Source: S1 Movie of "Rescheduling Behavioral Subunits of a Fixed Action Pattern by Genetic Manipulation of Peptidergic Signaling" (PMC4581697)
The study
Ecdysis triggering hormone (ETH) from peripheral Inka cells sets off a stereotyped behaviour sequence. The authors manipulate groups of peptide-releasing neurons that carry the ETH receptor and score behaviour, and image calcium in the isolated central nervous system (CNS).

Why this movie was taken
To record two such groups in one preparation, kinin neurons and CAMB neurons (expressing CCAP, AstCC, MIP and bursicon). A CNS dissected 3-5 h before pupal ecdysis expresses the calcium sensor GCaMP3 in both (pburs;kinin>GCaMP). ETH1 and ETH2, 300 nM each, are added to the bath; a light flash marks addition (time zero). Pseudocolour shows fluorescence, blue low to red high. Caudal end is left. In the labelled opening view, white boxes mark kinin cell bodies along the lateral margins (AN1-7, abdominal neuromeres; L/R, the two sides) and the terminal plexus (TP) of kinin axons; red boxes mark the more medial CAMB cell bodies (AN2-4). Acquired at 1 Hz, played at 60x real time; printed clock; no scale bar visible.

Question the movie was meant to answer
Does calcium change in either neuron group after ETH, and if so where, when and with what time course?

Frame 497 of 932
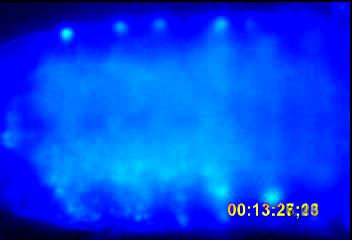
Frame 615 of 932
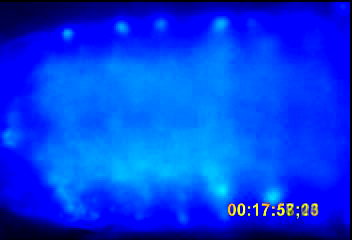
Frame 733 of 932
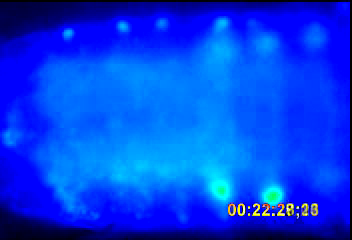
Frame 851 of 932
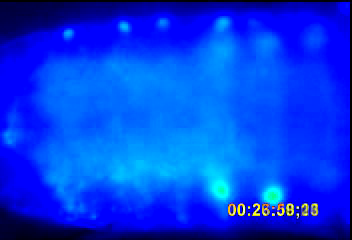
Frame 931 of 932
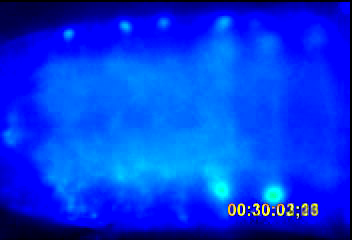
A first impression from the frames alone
CAMB cells enter one by one, sag partway, then climb again almost together. First entry is spread over almost 90 s, but my notes place the second rise of all six cells within about 25 s (near 21:00-21:25). The left AN2-3 cells and right AN2 look fainter at frame 691 than at 665 and are stronger again by 718. Spread entry followed by joint re-rise suggests that the cells become coupled once active, through their own peptides, gap junctions or a shared late input. The coupling is inference; the change in spread was measured in this one preparation.

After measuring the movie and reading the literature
Ecdysis neurons start singly, then brighten again
After the moulting hormone is added, six of six scored peptide-releasing neurons in one fly nervous system switch on one by one over about 90 seconds, dim, and brighten again within about 23 seconds of each other, but one of the six had already re-brightened a minute earlier, and by a permutation test the gain in togetherness is not secure in this one recording.

Ecdysis triggering hormone eventually switches on the CAMB neurons, whose peptides help start ecdysis. The first reader saw six of these cells enter one at a time, fade, then brighten almost together, and suggested that they become coupled.

The tests that the coupling claim most needs cannot be run: there is no second calcium movie, no manipulation, and no third round of bursts after 1300 s. The one sharper test available, shuffling first-to-second intervals among cells, did not clearly support tightening (p = 0.10 for six cells, 0.05-0.07 for five).

The sequence itself is real. In 6 of 6 cells calcium rises between 1116 and 1204 s (range 87.5 s), sags by 23-45% of its first peak, and rises again between 1260 and 1283 s (range 22.7 s). Steps are far above noise and survive local background subtraction. Terminal plexus and caudal neuropil stay flat; kinin somata rise only slightly, although the same traces record their earlier oscillations strongly.

The comparison of spreads needs correcting. AN4R, the earliest cell, had already re-risen at 1212 s, just after AN4L joined; its event at 1279 s is its third, and it is centred on its own soma. Using each cell's own second event, the spread is 70 s, and intervals are regular, 95 s with SD 8.6 s. In the other five cells spread halves, from 46 to 23 s, with order largely kept. The joint rise is also two sub-steps: right AN3 and AN2 first, the left cells with AN4R about 15 s later, each with a midline transient in the matching segment.

I infer that sag and re-rise are successive bursts. What times them is open. A similar private interval in each cell explains much (about 40%). A loosely shared drive or weak coupling (about 50%) better explains AN4R's early third burst and the paper's Fig 2B1, apparently another preparation, where 3 of 3 active cells rise near 21 min as AN4L first fires and 3 of 4 rise near 23 min despite unequal intervals. Peptides, gap junctions and common input cannot be told apart.

The source text says only that CAMB onset is less synchronous than kinin activity; the re-rise is plotted, not discussed. The nearest paper, PMC8716061, already reports CCAP oscillations of 50-200 s with partial coordination, strongest within a segment and poorly phase-locked. What is left as new is a possible tightening between first and second bursts, seen in one preparation and not secure.

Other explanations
1. Each cell repeats on a similar private interval of about 95 s from its own onset, no coupling, about 40%. For: interval SD 8.6 s; order preserved (rho 0.94, own second events); shuffle test not significant. Against: AN4R's early third event, AN4L's short interval, and aligned rises with unequal intervals in Fig 2B1. It is not a sustained rhythm either: no third round in 5 of 6 cells.
2. Shared late input rather than mutual coupling: a sub-case of the best explanation, not separable. Right-then-left sub-steps speak against one simultaneous pulse.
3. Focus, lamp or drift, under 5%. Against: TP and caudal neuropil flat, events segment- and side-specific. For: small kinin changes of +5 to +7.
4. Colour-map or compression artefact, under 2%: dim cells in the unsaturated palette show it too.
5. Light spread between cells, about 3%: AN4R's events peak on its own soma.

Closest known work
NEAREST: PMC8716061 (opened). 9-13 ETH-treated preparations, AN1-4 CCAP neurons: alpha cells oscillate at 50-200 s (mean 166 s in the 47% with a clear period), activity is significantly correlated, most strongly across a segment, with poor phase coordination. Same: repeated irregular bursts, partial coordination. Different: spread of first entry is not compared with spread of the next burst; that comparison is all that is left as new, and it is not secure here.
PMC5158135 (opened): alpha CCAP neurons give a barrage of spikes, beta neurons a sustained rise; EH and PBURS affect the response. Same: repeated spikes. Different: no re-alignment in the passages read.
PMC4581697 (source, opened): Fig 2B1 plots aligned re-rises without comment.
PMC5720592 (opened, passages): bursicon neurons drive alternating activity in receptor neurons; no CAMB-to-CAMB coupling in the passages read.
PMC3729985 (opened, passages): CCAP neurons have mixed local input and output (abstract); no direct coupling evidence found with my search words.

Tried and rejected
Focus, lamp and drift: not supported. Light spread from AN4L into AN4R: not supported. Permutation of intervals: did not reach p < 0.05. Search for a third round after 1300 s: none. Late slow residuals (22-30 min), after regressing out kinin and neuropil traces, still correlate at 0.34-0.79 in 13 of 15 CAMB pairs, but AN4R-AN2R is -0.21 and AN3R-AN2R 0.30; the smoothing leaves few independent samples, so this is weak support only. Right kinin cells lie under or beside the clock and were not used. A sharpness measure in a check was cut off and is not used.

